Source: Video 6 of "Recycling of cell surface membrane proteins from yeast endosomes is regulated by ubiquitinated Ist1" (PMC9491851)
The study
The authors use budding yeast (Saccharomyces cerevisiae) to study how surface membrane proteins, such as nutrient transporters, travel through endosomes after internalization, and which proteins act there.

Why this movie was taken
To follow two ESCRT-related proteins together in live cells. Ist1-mCherry (magenta) reports Ist1, an ESCRT-III-associated protein; Vps4-GFP (green) reports Vps4, an ATPase used as an endosome marker. No treatment is mentioned; the strain is probably otherwise wild type, and imaging probably Airyscan confocal at room temperature. Columns, left to right: Ist1, Vps4, merge (overlap white). The top row shows graded intensity; the bottom row appears to be a thresholded version of the same images, though the paper does not say so. The large magenta object at lower right is not identified. The printed clock runs from 0 to 165 s, roughly 5 s per distinct image (inferred). Playback is 5 frames per second. No scale bar is visible.

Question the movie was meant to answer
How are the Ist1 and Vps4 signals distributed relative to each other, and how do they behave over time?

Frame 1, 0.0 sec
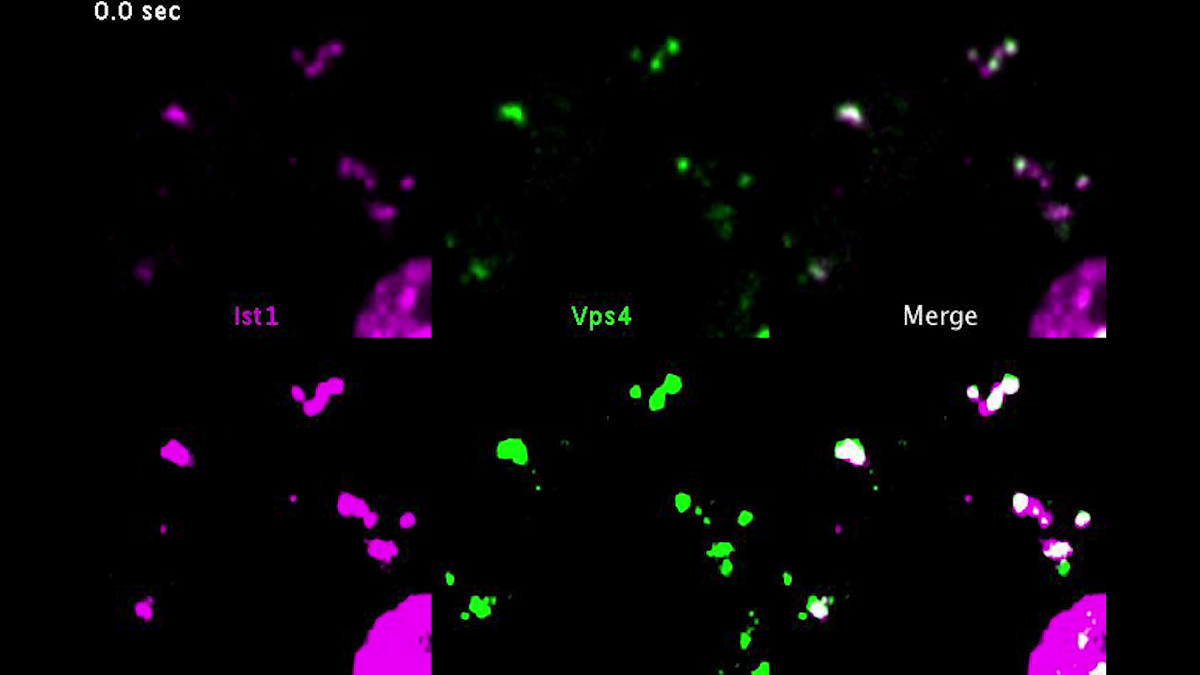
Budding yeast sort internalized surface proteins, such as nutrient transporters, at endosomes, sending them either to the vacuole for degradation or back to the plasma membrane. In the degradative route, ESCRT-III filaments assemble on the endosome and help bud cargo into its lumen, while the ATPase Vps4 pulls subunits out so that the filaments remodel and are reused. Ist1 resembles ESCRT-III subunits and binds Vps4; in mammalian cells it has also been linked to fission of endosomal tubules (PMC5412567). This movie asks whether the two proteins stay on the same endosomes and move together.

At the start, both proteins are concentrated on a few endosome-like structures, in at least four separate groups that probably belong to different cells, whose outlines are unlabelled. A faint Vps4 haze around some groups is probably the cytosolic pool. Most bright structures carry both proteins. The match is incomplete: in an elongated, bent cluster and in a chain of spots, Ist1 continues between or beyond the Vps4 peaks, so the proteins probably occupy partly different domains or adjoining endosomes. Some small spots carry only one marker, though thresholding, which cuts at roughly a tenth of the brightness scale, makes faint signal look as strong as bright signal. The large object filled with Ist1-channel signal is unlike these endosomes, perhaps a dead or autofluorescent cell, and I leave it out.

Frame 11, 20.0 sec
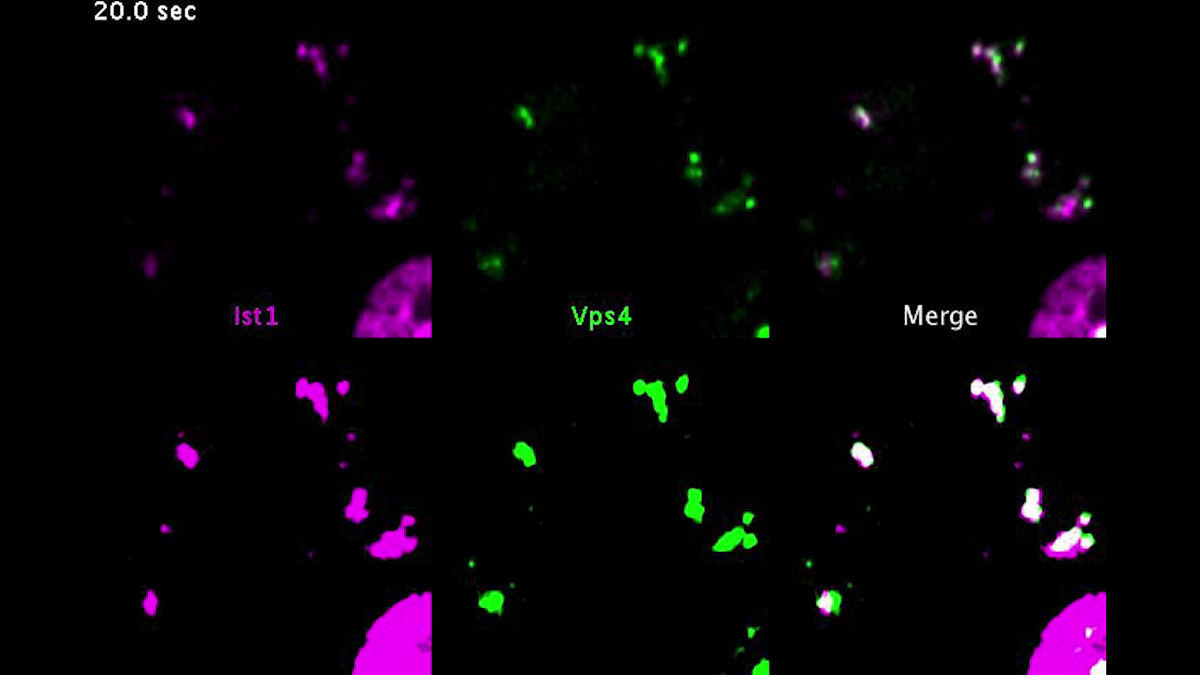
The endosomes jostle and change arrangement within seconds, yet most keep both proteins, so Ist1 and Vps4 seem to stay on the same moving compartments. The bent cluster reshuffles into a hook-shaped group beside a separate spot, with both markers following the new layout. The chain, where Ist1 had extended beyond Vps4, gathers by 10 s into a compact body carrying both, which suggests that adjoining endosomes or domains drew together. Fusion cannot be told from close apposition.

The ratio still varies locally. By 10 s a bright Vps4-rich spot with only weak Ist1 appears beside the Ist1-rich cluster and stays through 20 s while its Ist1 climbs. It may have moved in, perhaps from the dimmer Vps4-rich lobe beneath the cluster, and could be acquiring Ist1 or being overlapped by its neighbour. The isolated endosome drops to about a quarter of its Vps4 and 40% of its Ist1 by 10 s and partly recovers by 20 s. Movement through focus would do this, but so could joint release and return: in yeast, ESCRT-III subunits and Vps4 come and go at endosomes in correlated bursts lasting 3–45 s (PMC5665648).

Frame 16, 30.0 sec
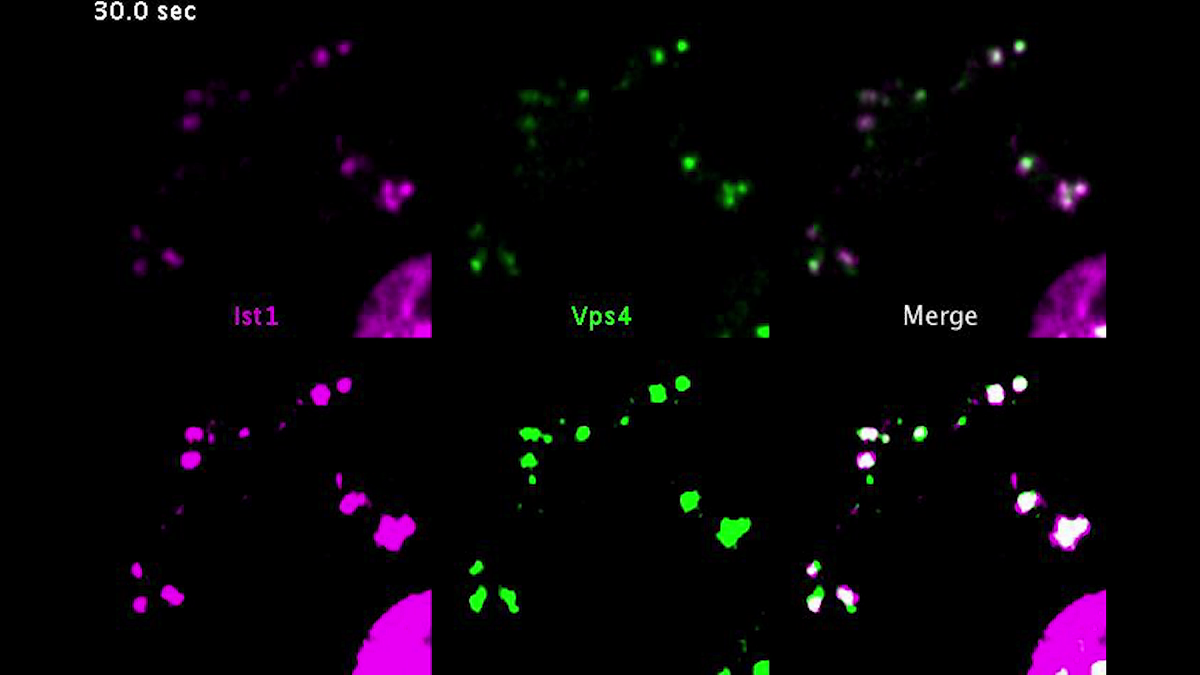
The endosomes break formation into smaller separate bodies, and nearly every sizeable piece still carries both Ist1 and Vps4, which strengthens the case that the two proteins share compartments. The hook-shaped group loosens by 25 s and is replaced by two compact spots at 30 s. The isolated endosome is still one body at 25 s, with faint, Vps4-rich spots nearby. At 30 s two dimmer bodies and several small spots lie there in an arc, perhaps along a vacuole or the cell edge. Division is possible, but clustered endosomes drifting apart or new ones entering focus would look the same.

The opposite happens in the Ist1-rich cluster: its neighbouring Vps4-rich spot is no longer separate by 30 s, and both markers occupy one lobed group. The nearby pair of Vps4 peaks gives way to one, with Ist1 extending past it. Local ratios therefore change within seconds, through protein exchange, rearrangement or movement between channel exposures.

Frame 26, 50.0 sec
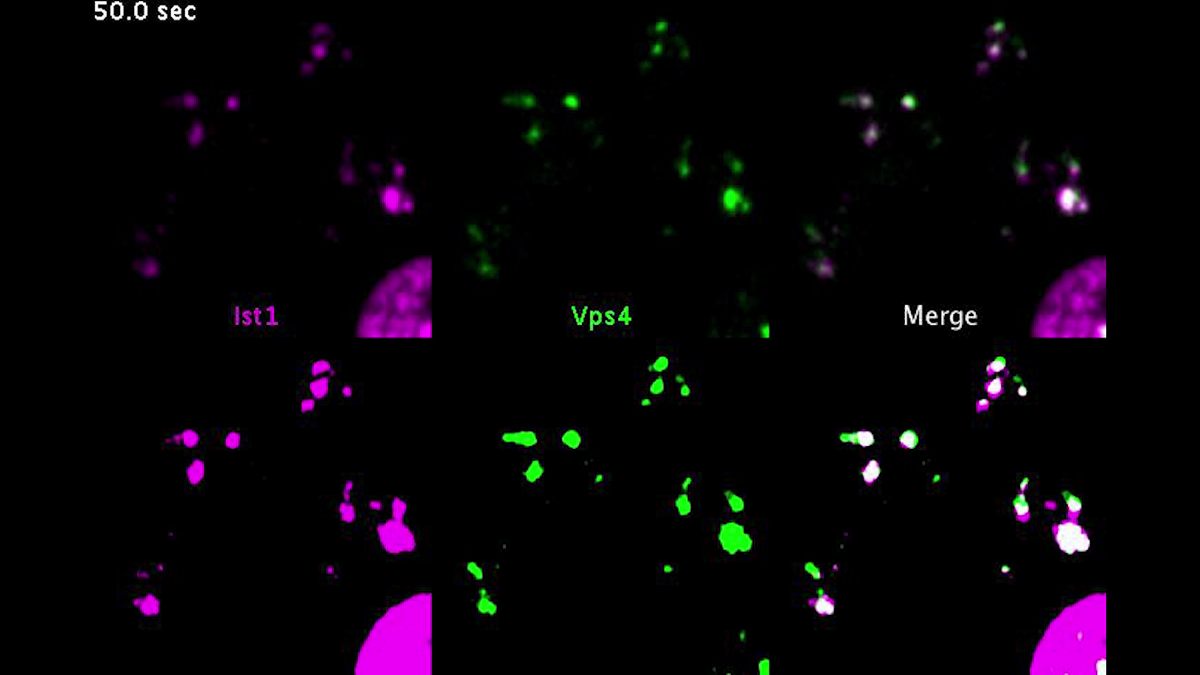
The endosomes keep gathering and separating, and Ist1 and Vps4 mostly rise, fall and move together, as expected if both sit on the same compartments. In the Ist1-rich cluster, the lobes loosen by 40 s, exposing a patch with much more Ist1 than Vps4. By 50 s the cluster is a compact body bright in both, with smaller bodies beside it. Total signal around it rises by about a third for Ist1 and 60% for Vps4 between 40 and 50 s, so repacking alone cannot account for it: more protein was recruited, or further endosomes came into view.

In the stacked pair, the lower endosome becomes the brightest of its group in both markers at 40–45 s, then halves in both by 50 s. Next to the pair, a small spot seen at 40 s is no longer separate at 45 s. The neighbour brightens in Vps4 by 45 s and gains most of its Ist1 by 50 s, through joining, staggered recruitment or a change of focus. The upper endosome of the pair now has an extension that looks purely Vps4-rich after thresholding; its graded signal also holds dimmer Ist1. It could be a tubule or a neighbouring small endosome.

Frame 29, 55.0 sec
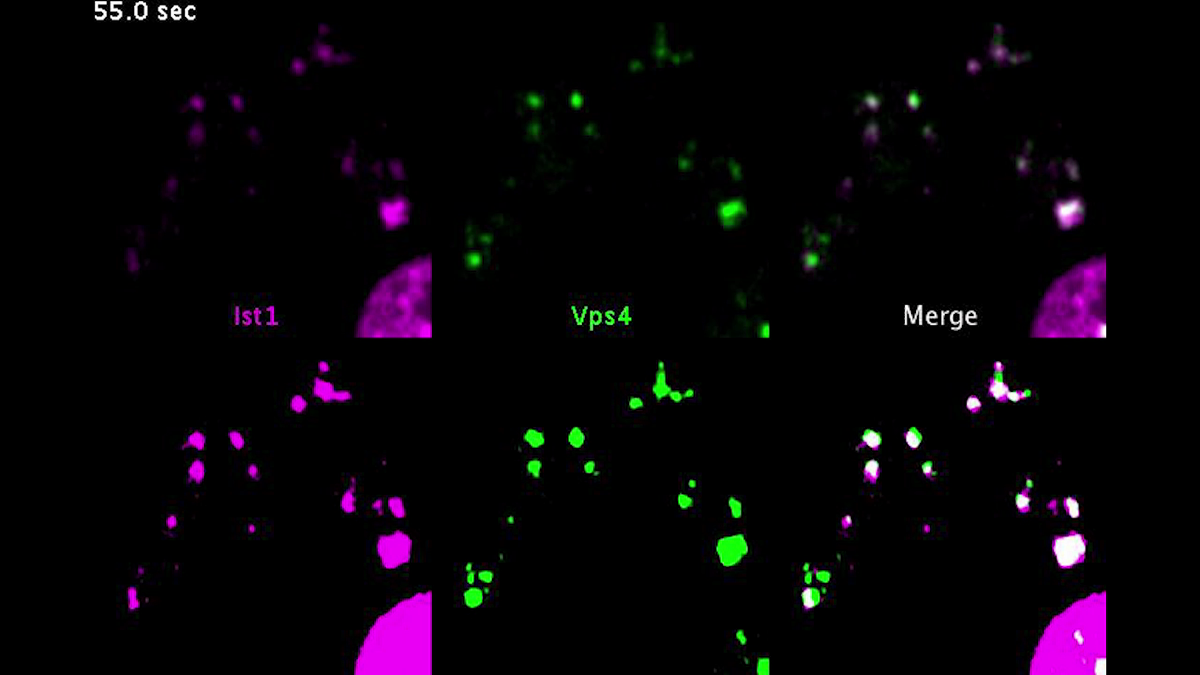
The endosomes keep their shared Ist1 and Vps4 as they regroup, but the balance between the two can shift within 5 s. The extension on the upper endosome of the stacked pair is gone, leaving a compact body carrying both markers. So it was short-lived: a tubule that retracted or detached, a small endosome that joined or left, or a motion artefact. The lower endosome of the pair keeps fading in both markers. Below the endosome that neighbours the pair, a spot that had Vps4 without clear Ist1 now carries both, through Ist1 recruitment or the arrival of another endosome.

In the group farthest from the endosome chain's neighbours, probably in another cell, the brightest body changes from Ist1-containing to strongly Vps4-rich, with Ist1 offset to one side. If it is the same endosome, Vps4 may have accumulated as Ist1 fell, but its shift in position makes replacement by a neighbour equally possible. The brightest body of the movie draws in its side lobe and separates from the smaller endosome beside it, both markers following.

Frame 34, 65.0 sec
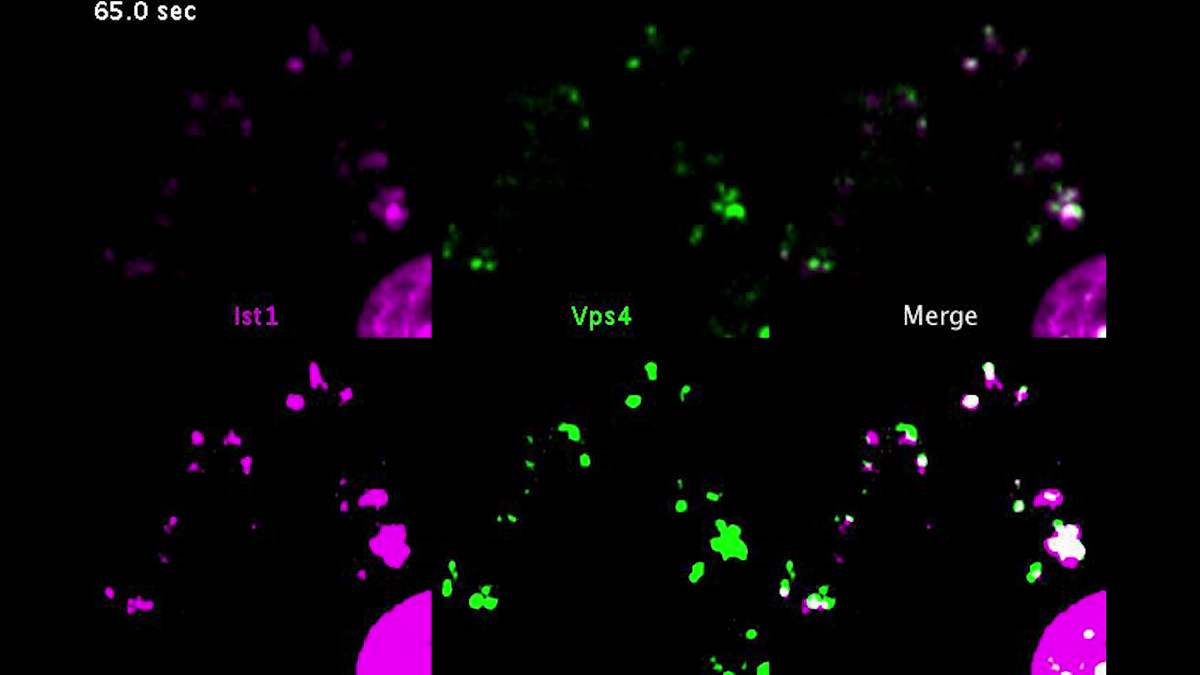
The endosomes scatter again, and their Ist1-to-Vps4 balance proves changeable even where both proteins stay nearby. The stacked pair continues a fade under way since about 45 s. Its lower endosome loses both proteins in step, whereas the upper one loses more than half its Vps4 between 60 and 65 s and only about a fifth of its Ist1. Vps4 may have left the upper endosome first, although thresholding exaggerates the contrast. In the neighbouring endosome Vps4 forms an arc with Ist1 mostly along one side, consistent with separate domains or two touching endosomes.

In the far group, the Vps4-rich body overlaps well with Ist1 at 60 s, then gives way to two Vps4 peaks over an Ist1 band, which weakens the idea of a lasting Vps4-for-Ist1 exchange there. The brightest body loosens from compact to lobed, with several Vps4 peaks inside broader Ist1, so it is probably a cluster. Since the start, Vps4 in and around it has risen about 2.5-fold and Ist1 about 1.5-fold. An area that began with about twice as much Ist1 as Vps4 signal is now nearly balanced, as if Vps4 were catching up. Recruitment or arriving Vps4-rich endosomes would both fit.

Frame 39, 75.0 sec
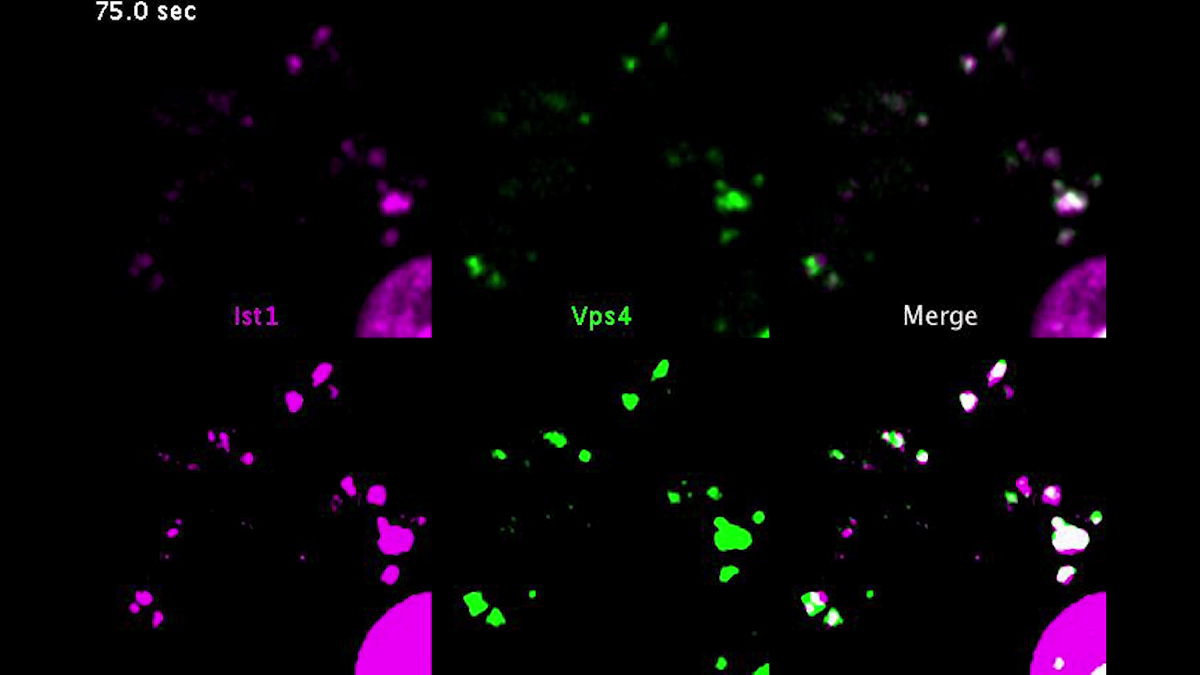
The endosomes repack again, and the spots with unequal Ist1 and Vps4 prove unstable. The Vps4-rich body beside the brightest cluster moves round to its underside, and its Ist1 more than triples from 65 to 75 s while its Vps4 hardly changes. Focus alone would not readily do that, so Ist1 was probably recruited, or an Ist1-bearing neighbour joined it. The cluster itself draws in from lobed to compact, both markers following and now about equally bright. Just above, the Ist1-rich body rounds up beside a second Ist1-rich one, which still overlaps Vps4 at 70 s but lies next to a Vps4-rich spot at 75 s; these could be separating domains or two endosomes sliding apart.

At the stacked pair, the remaining Ist1 breaks into faint specks by 70 s, so Ist1 follows Vps4 down within seconds. That order fits Vps4 leaving shortly before Ist1, but the pair drifting out of focus remains possible. In the far group, the two Vps4 peaks become a compact shared body, then two bodies, with Ist1 offset to one side of the larger.

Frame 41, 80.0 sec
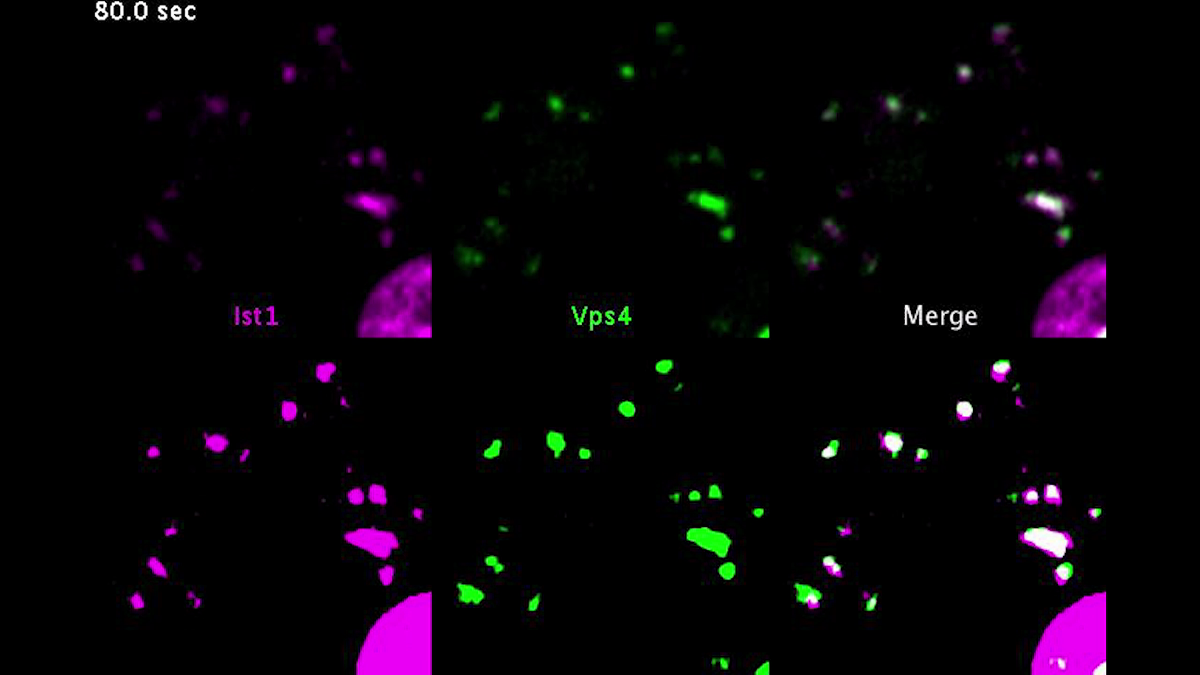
The endosomes change shape and grouping again, with Ist1 and Vps4 still largely moving together. The brightest cluster goes from compact and lobed to a bar in both markers, with Ist1 reaching past Vps4 at its ends. An endosome stretching or several lining up would both fit. Elsewhere, a dim, scattered group gathers into one brighter body carrying both proteins, either by clustering or by coming into focus.

Just above the cluster, both Ist1-rich bodies now overlap Vps4, though a small Vps4 spot remains beside them. The apparent separation at 75 s was therefore brief and is weak evidence for lasting domains. In the far group, the strongly Vps4-rich body dims and smaller, dimmer bodies lie around it, so the endosomes are probably dispersing.

On most endosomes, including the one beneath the cluster, Ist1 sits slightly to the same side of Vps4. This shared direction has been present since the start and averages about a tenth of a spot's width, so a small channel offset probably produces many of the thin Ist1 fringes. It is too small to explain the larger separations.

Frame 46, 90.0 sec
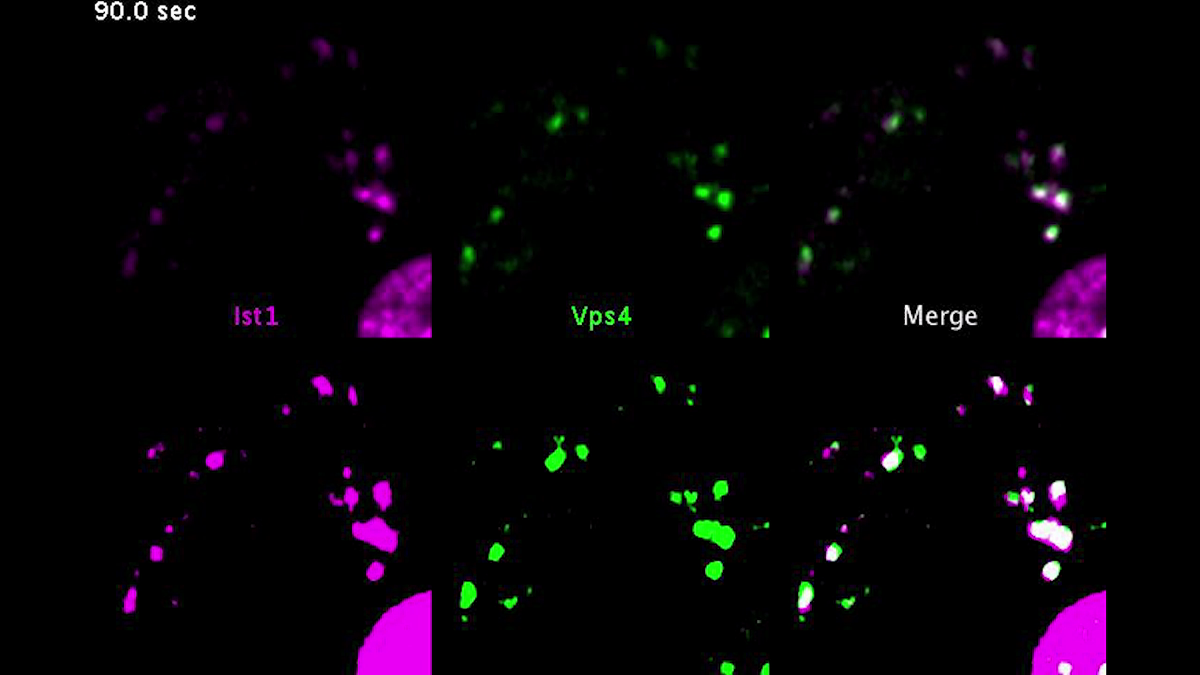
The brightest endosome cluster resolves into two parts that remain joined, and Ist1 and Vps4 follow together. The bar seen at 80 s shows uneven Vps4 at 85 s and two clear peaks by 90 s, with matching Ist1 lobes, so it was more likely adjoining endosomes than one stretched compartment, though early division of one is possible. Ist1 still reaches slightly beyond Vps4.

The endosome beneath becomes compact and brighter in both markers, its Vps4 more than doubling since 75 s, after its Ist1 had risen first. It also loses its Ist1 offset, so a fixed channel offset does not explain all the displacement.

In the group that began as the bent cluster, the compact endosome loses about 70% of its Vps4 by 85 s but only a quarter of its Ist1, and both are nearly gone by 90 s. Focus should dim both alike, so Vps4 may have left just ahead of Ist1. Another endosome keeps both proteins while a thin, forked Vps4 extension appears beside it. That could be a tubule, but it is faint and sharpened by thresholding, so small neighbouring vesicles are equally plausible.

